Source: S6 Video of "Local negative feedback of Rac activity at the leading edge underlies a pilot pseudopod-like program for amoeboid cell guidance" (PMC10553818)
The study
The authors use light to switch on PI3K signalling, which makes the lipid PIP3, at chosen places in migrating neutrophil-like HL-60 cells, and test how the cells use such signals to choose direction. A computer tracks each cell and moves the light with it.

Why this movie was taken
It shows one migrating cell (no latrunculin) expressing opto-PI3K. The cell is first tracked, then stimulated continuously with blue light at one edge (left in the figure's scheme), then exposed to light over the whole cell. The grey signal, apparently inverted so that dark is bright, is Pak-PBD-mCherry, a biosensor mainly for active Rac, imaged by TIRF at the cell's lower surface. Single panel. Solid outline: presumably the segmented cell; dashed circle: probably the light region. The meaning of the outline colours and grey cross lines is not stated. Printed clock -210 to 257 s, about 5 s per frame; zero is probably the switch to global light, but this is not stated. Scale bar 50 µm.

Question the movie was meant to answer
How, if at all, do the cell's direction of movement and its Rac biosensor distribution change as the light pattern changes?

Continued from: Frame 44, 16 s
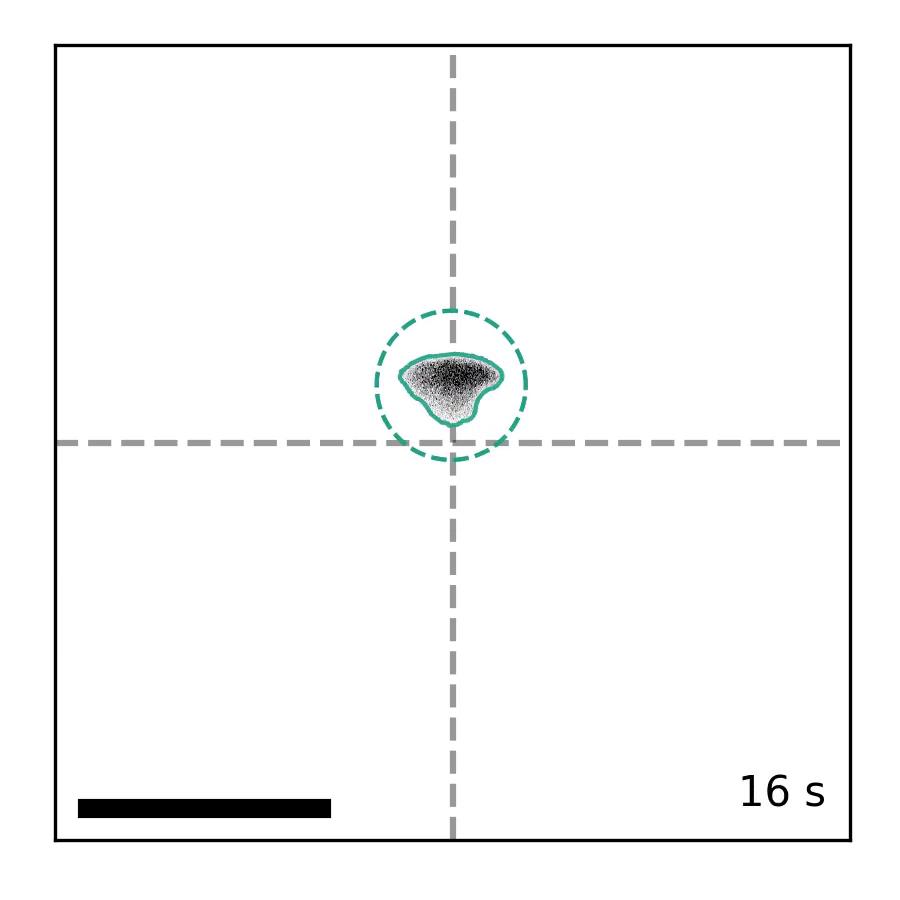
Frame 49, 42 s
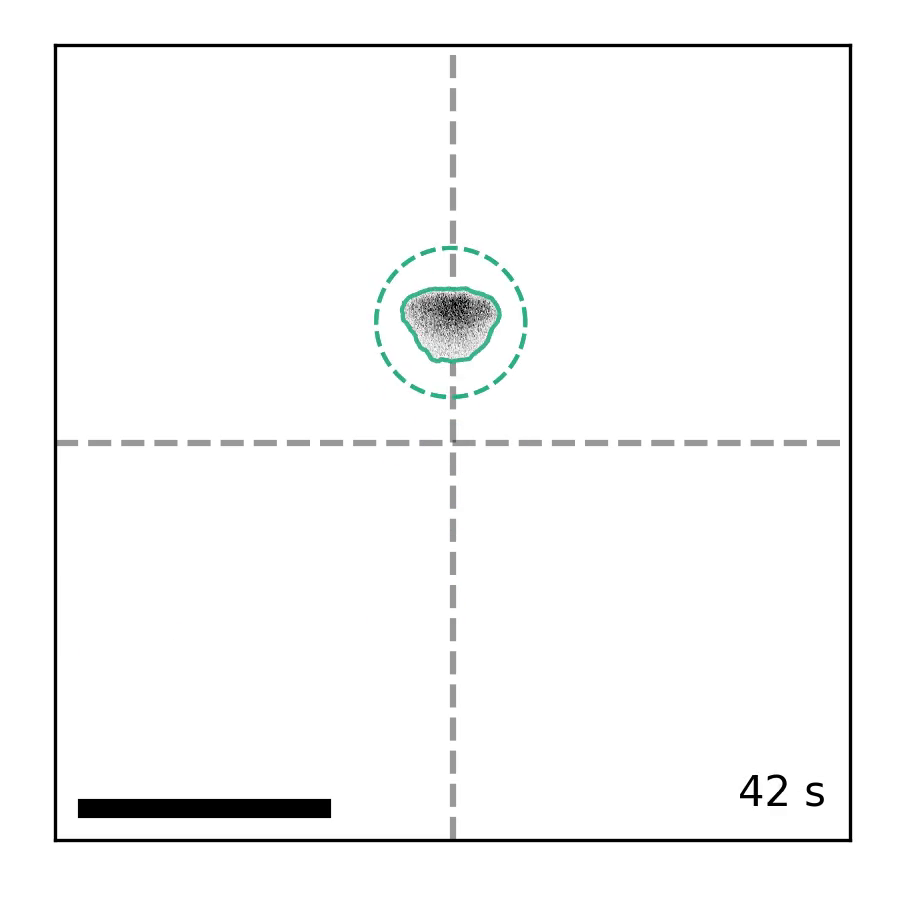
The cell keeps running straight under global light, so removing the spatial difference in stimulus has not turned it within about 40 s. It advances about 12 to 13 µm in 26 s, near 29 µm/min, with no clear sideways drift. Uniform PIP3 apparently leaves its existing polarity in charge.

The Rac rise after the switch was not sustained: Pak-PBD weakens between 21 and 26 s and is patchy by 37 s, when the leading edge has a shallow dent away from the formerly lit corner. By 42 s the edge is smooth and a denser patch has returned behind its middle. A transient rise could reflect adaptation to global PIP3, but similar dimming occurred earlier without a switch.

The tapered tail is drawn up by 26 s into a rounded, still Rac-poor rear, probably through contraction and adhesion release. The formerly lit end of the front stays dimmer than the opposite end until 31 s, but by 37 to 42 s the two are nearly equal, so this asymmetry gives no support yet for lasting inhibition at the formerly lit side.

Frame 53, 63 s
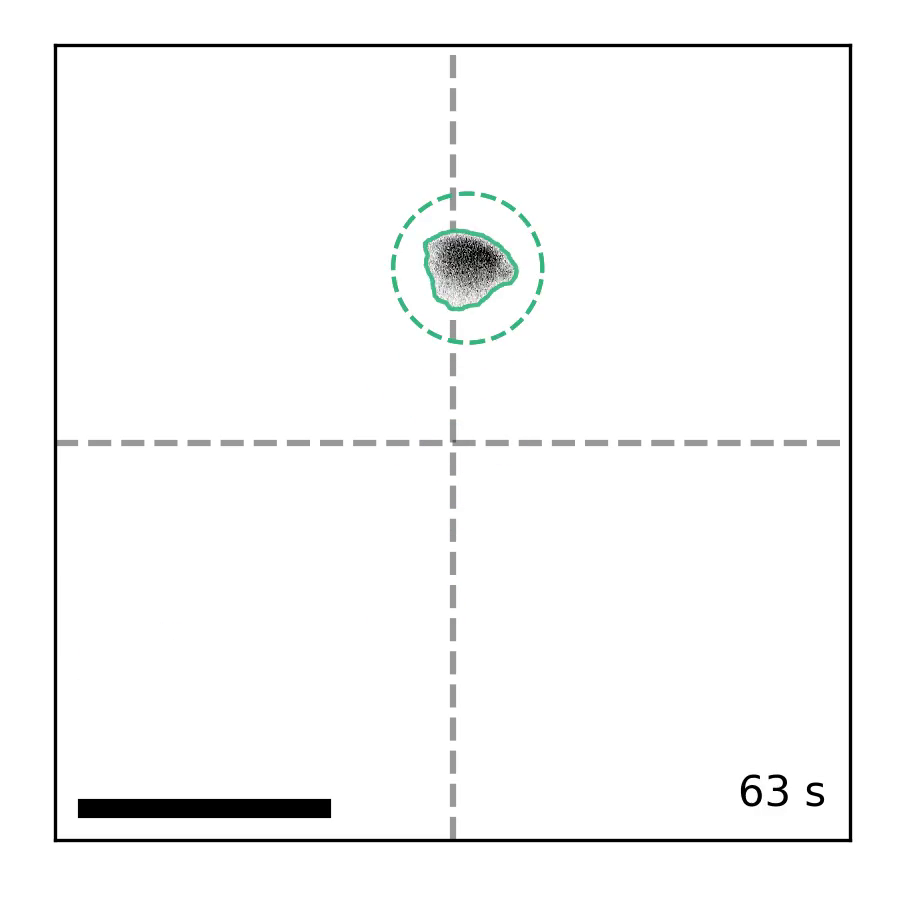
The cell is beginning to turn away from the formerly lit side. It keeps its speed, with the body advancing about 11 µm in 21 s (near 32 µm/min), but its path drifts sideways from about 47 to 52 s and is tilted roughly 20 to 25° in the last step.

Front activity is redistributed as the path bends. At 47 s the formerly lit corner pushes out a pale, pointed lobe, which is withdrawn by 52 s. Pak-PBD then becomes denser toward the opposite side of the front, and by 58 s the formerly lit flank dents inward while the opposite corner sharpens. By 63 s that corner has extended, with Pak-PBD reaching toward it.

This reopens the idea of lasting inhibition, which the previous note found unsupported: earlier local PIP3 may have induced an inhibitor there that global light no longer offsets. Rear contraction probably helps pull in the weakened flank. The turn is still small, and spontaneous wandering could explain it.

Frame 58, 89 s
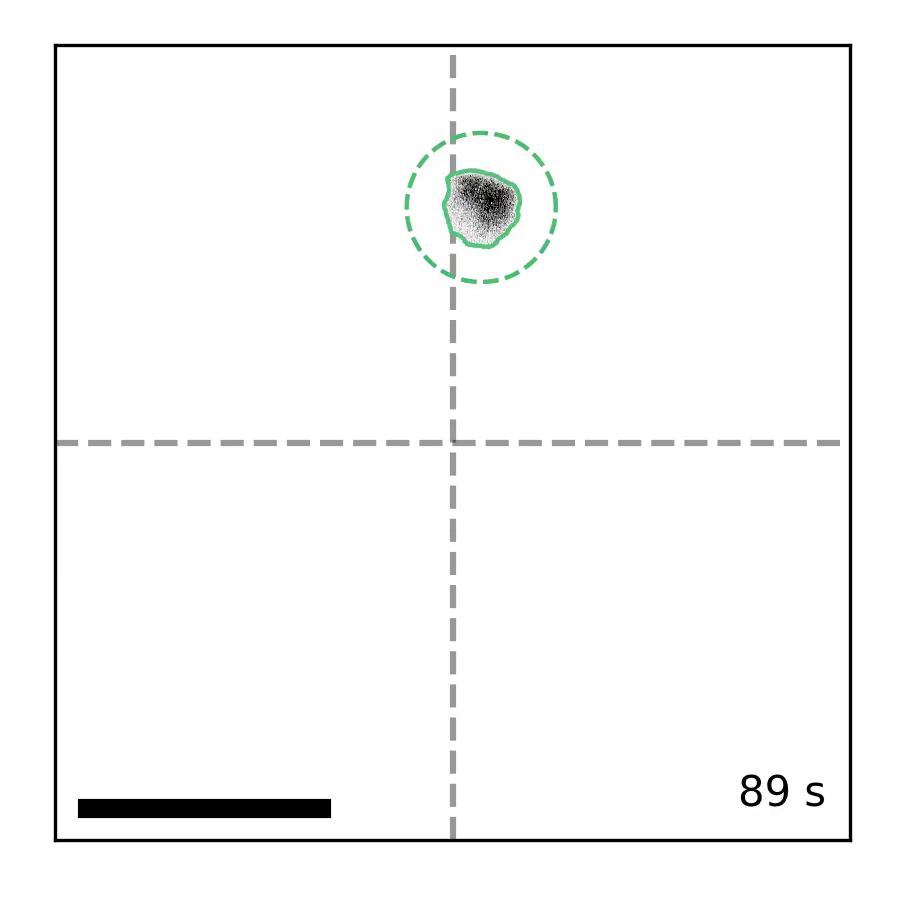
The cell's turn away from the formerly lit side stalls after 63 s, and only in the last step does its path clearly tilt that way again, so the lean in the previous note was not yet a sustained turn. Overall the body advances about 12 µm in 26 s, near 28 µm/min, with only about 3 µm of sideways drift.

Polarity, however, is becoming lopsided. By 73 s the front spans about 20 µm with a point at each end, and the opposite half already carries about 20% more Pak-PBD than the formerly lit half. This lean continues, while the formerly lit corner stays a pale point and is mostly drawn in by 89 s. The rear tapers by 84 s and then rounds up, probably through contraction, leaving a compact cell about 15 µm wide.

Persistent weakness of the formerly lit side fits local inhibition outlasting the local light. Yet protrusion still occurs there, and ordinary competition between front corners produced similar retractions before the switch.

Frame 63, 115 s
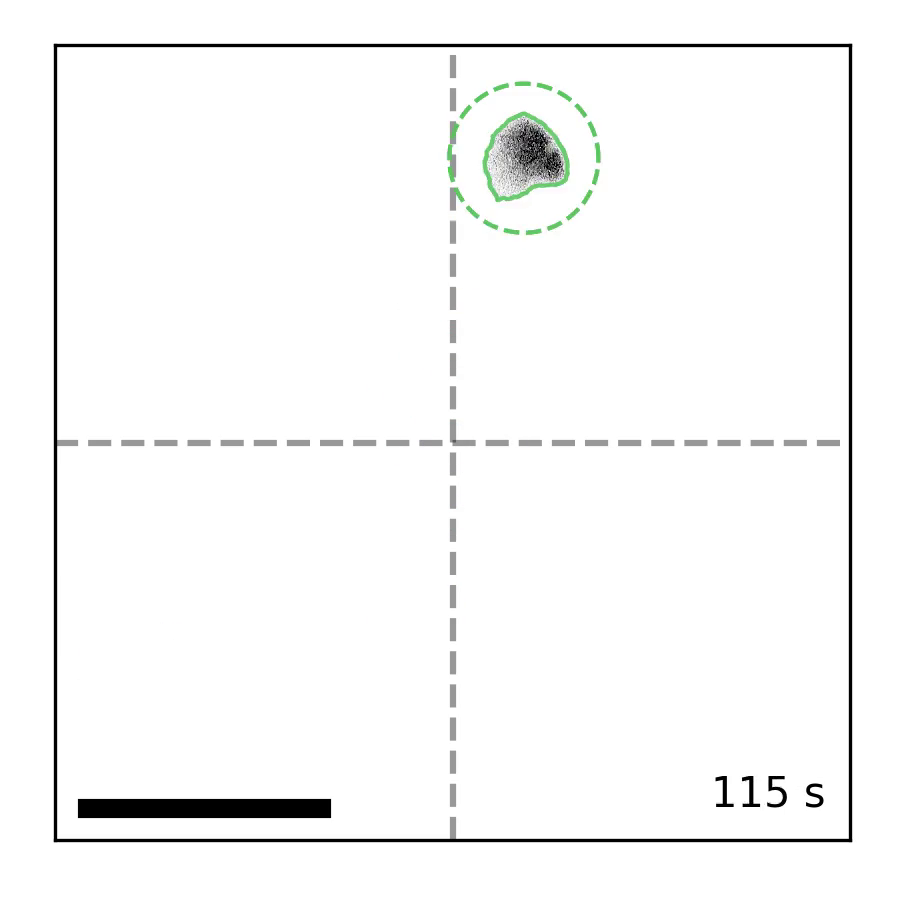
The cell now makes a sustained turn away from the formerly lit side, about 90 to 115 s after the probable switch to global light. It keeps its pace, moving about 13 µm in 26 s (near 30 µm/min), but its path tilts roughly 40° overall and most in the last step.

Rac polarity rotates with the path. The opposite corner sharpens from 94 s as Pak-PBD extends into it, and by 110 s a dense band runs along that flank. By 115 s this corner has its own dark patch beside the main Rac-rich zone. The formerly lit corner persists as a small pale nub until 110 s, then is absorbed. That flank stays Rac-poor and, with a new pale tail, becomes part of the rear, probably through myosin contraction.

Under uniform PIP3, this bias fits a local inhibitor that outlasts the local light and hands the front to the less-exposed side. The delay and the earlier spontaneous-looking swings mean that wandering is not excluded in one cell.

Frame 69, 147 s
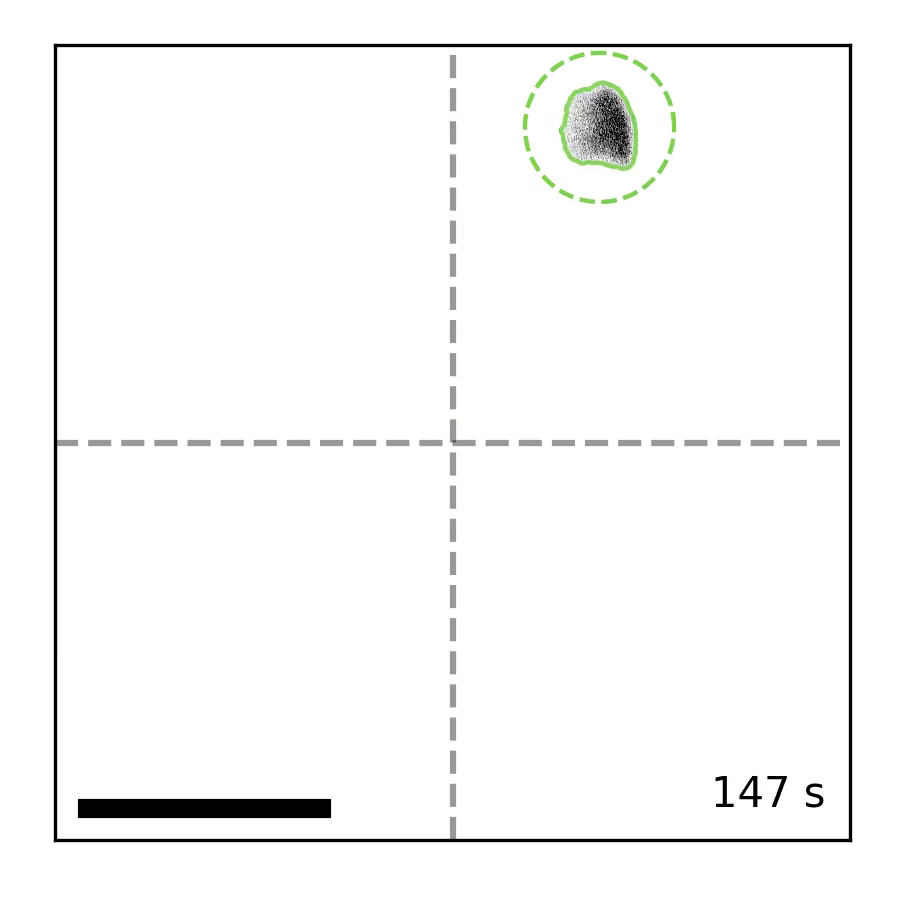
The cell completes its turn and now runs almost directly away from the formerly lit side, with its polarity rebuilt along the new heading. The path bends further until about 131 s, then holds within roughly 15° of perpendicular to the earlier run. Speed is kept, at about 16 µm in 32 s (near 30 µm/min), so the cell steers without stopping to repolarise.

The separate Pak-PBD patch at the opposite corner merges with the main Rac-rich zone by 121 s. By 131 s one dense band lines the whole new leading side, and by 147 s that front is broad and nearly straight. The old front tip becomes merely one end of it. The formerly lit flank, now the rear, stays Rac-poor; its small ragged nubs are drawn in, probably by myosin contraction and adhesion release.

This strengthens the case for local inhibition that outlasts the local light. However, positive feedback could hold any new heading once chosen, so persistence alone does not exclude a spontaneous turn.

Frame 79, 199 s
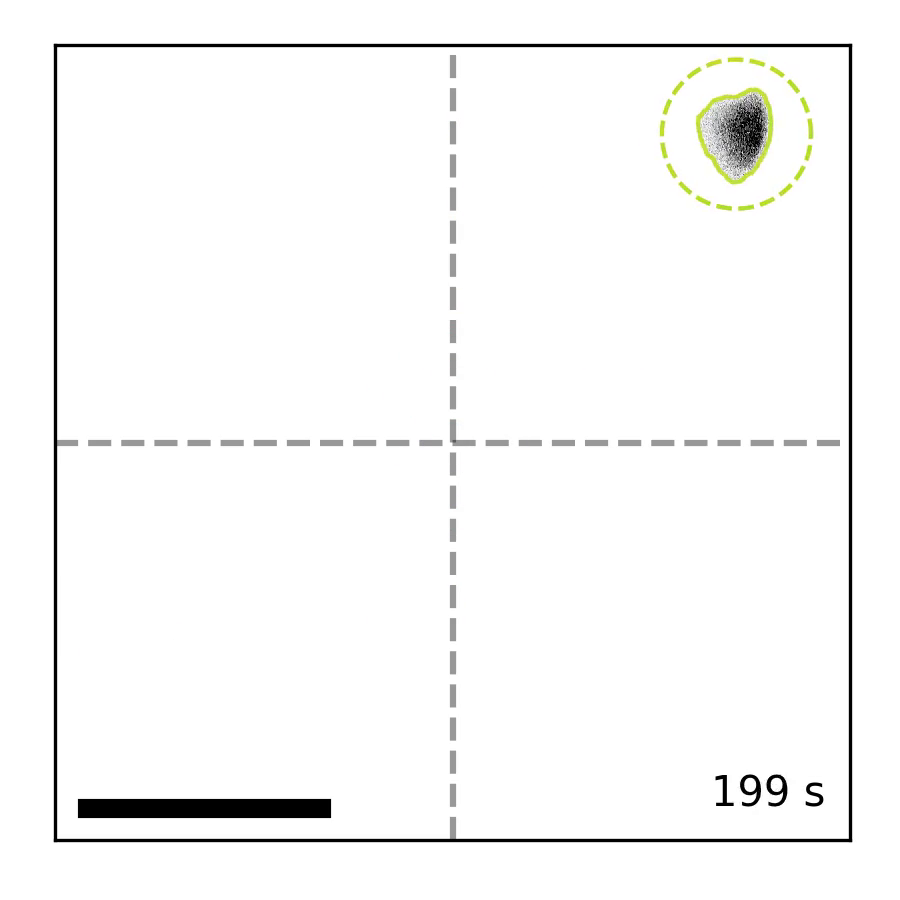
The cell keeps running straight away from the formerly lit side, showing that its new polarity is stable while light still surrounds the whole cell. It moves about 27 µm in 52 s (near 31 µm/min), with only 1 to 2 µm of sideways drift and no pause or reversal.

Pak-PBD stays concentrated along and behind the leading side, and the rear stays pale, so protrusion remains confined to one broad front. That front is about 20 µm wide until 163 s, narrows to roughly 16 µm at 173 s and widens again to about 21 µm by 189 s, with pale points at both ends. The rear draws out a small nub at 184 s and pulls it in, probably through myosin contraction and delayed adhesion release.

Uniform PIP3 evidently does not erase polarity here. Local inhibition may have set this heading, but Rac's positive feedback and rear contraction could now sustain it alone, so the straight run cannot show whether inhibition persists.

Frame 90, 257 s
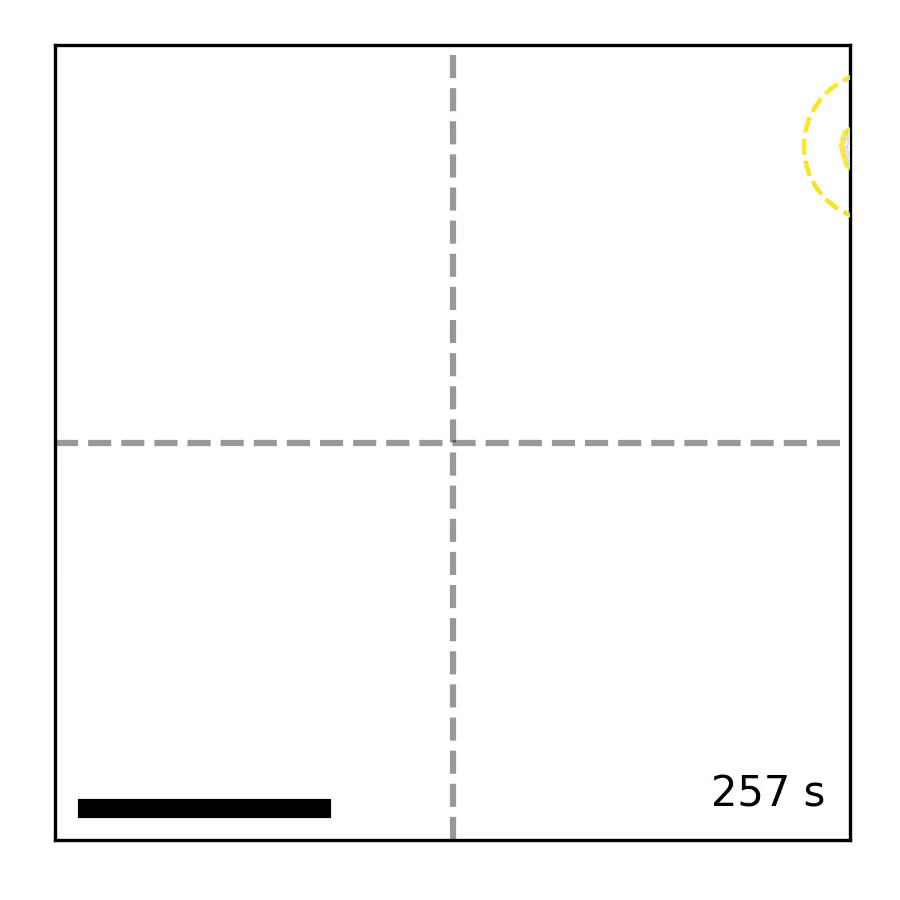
The cell keeps migrating away from the formerly lit side until it leaves the field, with no sign of returning to its old heading. It covers about 28 µm in 58 s (near 29 µm/min). Its only clear sideways shift, about 3 µm between 210 and 231 s, is opposite to its run before the turn, and the path then straightens.

While the front is visible, Pak-PBD stays dense along it and pale at the rear. By 231 s the strongest signal leans toward one front corner, but the path does not follow, so this was probably normal competition within a stable front. The rear draws to a point at 210 s and looks ragged at 236 s, as expected from uneven contraction and adhesion release. By 257 s only a pale sliver of rear remains, which says nothing about Rac at the front.

Under global light, this cell turned away from the previously stimulated side and stayed turned. That fits local inhibition outlasting local PIP3, with positive feedback holding the new polarity, but the delayed turn in one cell does not exclude wandering.

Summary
This neutrophil-like cell steers by redistributing Rac activity within a front that never disappears. PIP3 can help activate Rac, positive feedback sustains the front, and myosin probably retracts the Rac-poor rear. Until about -168 s the cell runs straight with Pak-PBD densest along its advancing side. It then curves toward the probable light region, which is re-aimed around the cell as its heading changes and stays about 45–95° to one side of the path. The turn comes in two bouts, about -168 to -79 s and -58 to -32 s, separated by a partial swing back, and rotates the heading by roughly 130° in all. At 0 s the circle expands around the cell, which supports zero as the switch to global light. The cell then runs nearly straight, leans the other way at 52–63 s, and turns sustainedly away from the formerly lit side from about 89 to 131 s. It keeps close to that heading until it leaves the field at 257 s. Speed stays near 28–38 µm/min throughout.

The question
Partly answered. With the probable light at one flank, the cell turned toward that side by about 130° (-168 to -32 s). Under global light it first kept its heading, then turned about 75° the other way by 131 s and about 90° by 157 s, and did not turn back. Pak-PBD was already weaker on the formerly lit half of the front before and just after the switch, nearly evened out at 37–42 s, leaned to the opposite side again from about 58 s, and lined the new front by 131 s. Reversal under uniform PIP3 fits local inhibition outlasting local stimulation, rather than simple following of PIP3. One cell with no unlit control and an unmarked light onset leaves spontaneous turning possible here. The companion S7 Video makes it less likely: about nine of twelve cells aligned the same way end up on the side away from the former light, and about three on the other. A modelling study of these experiments likewise shows cells reversing their turn on average, and a polarity model without a Rac inhibitor goes straight instead (PMC12874148).

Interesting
1. Signal inside the circle exceeded the cell average for most of the time until about -116 s (up to 1.4 times at -126 s) and was at or below it from -110 s to the switch, even while the cell kept turning that way. Local inhibition may build up where light has been applied, or an older front may dominate. I am fairly sure of the decline but unsure of its cause, since the circle covers only about a tenth of the cell, at its thin edge, and contact with the glass affects TIRF. In the immobilised cell of S5 Video, the pre-lit side responds less than the fresh side to later global light, which supports inhibition in these cells. Imaging PIP3, Rac and a membrane marker together, with unlit virtual spots as controls, would test it here.

2. The reversal took about 60–90 s to develop. This could reflect slow inhibitor dynamics or the stability of the old front. The delay is clear here; its meaning is uncertain. Varying the duration of local light and measuring turn delays across many cells would help.

3. Average Pak-PBD rose by about a quarter from -5 to 10 s, then fell back by 26 s. This could be a global Rac response that adapts, but it rose by about 40% from -126 to -105 s with no switch, so my confidence is low. Averaging many switches, with mock switches as controls, would test it.

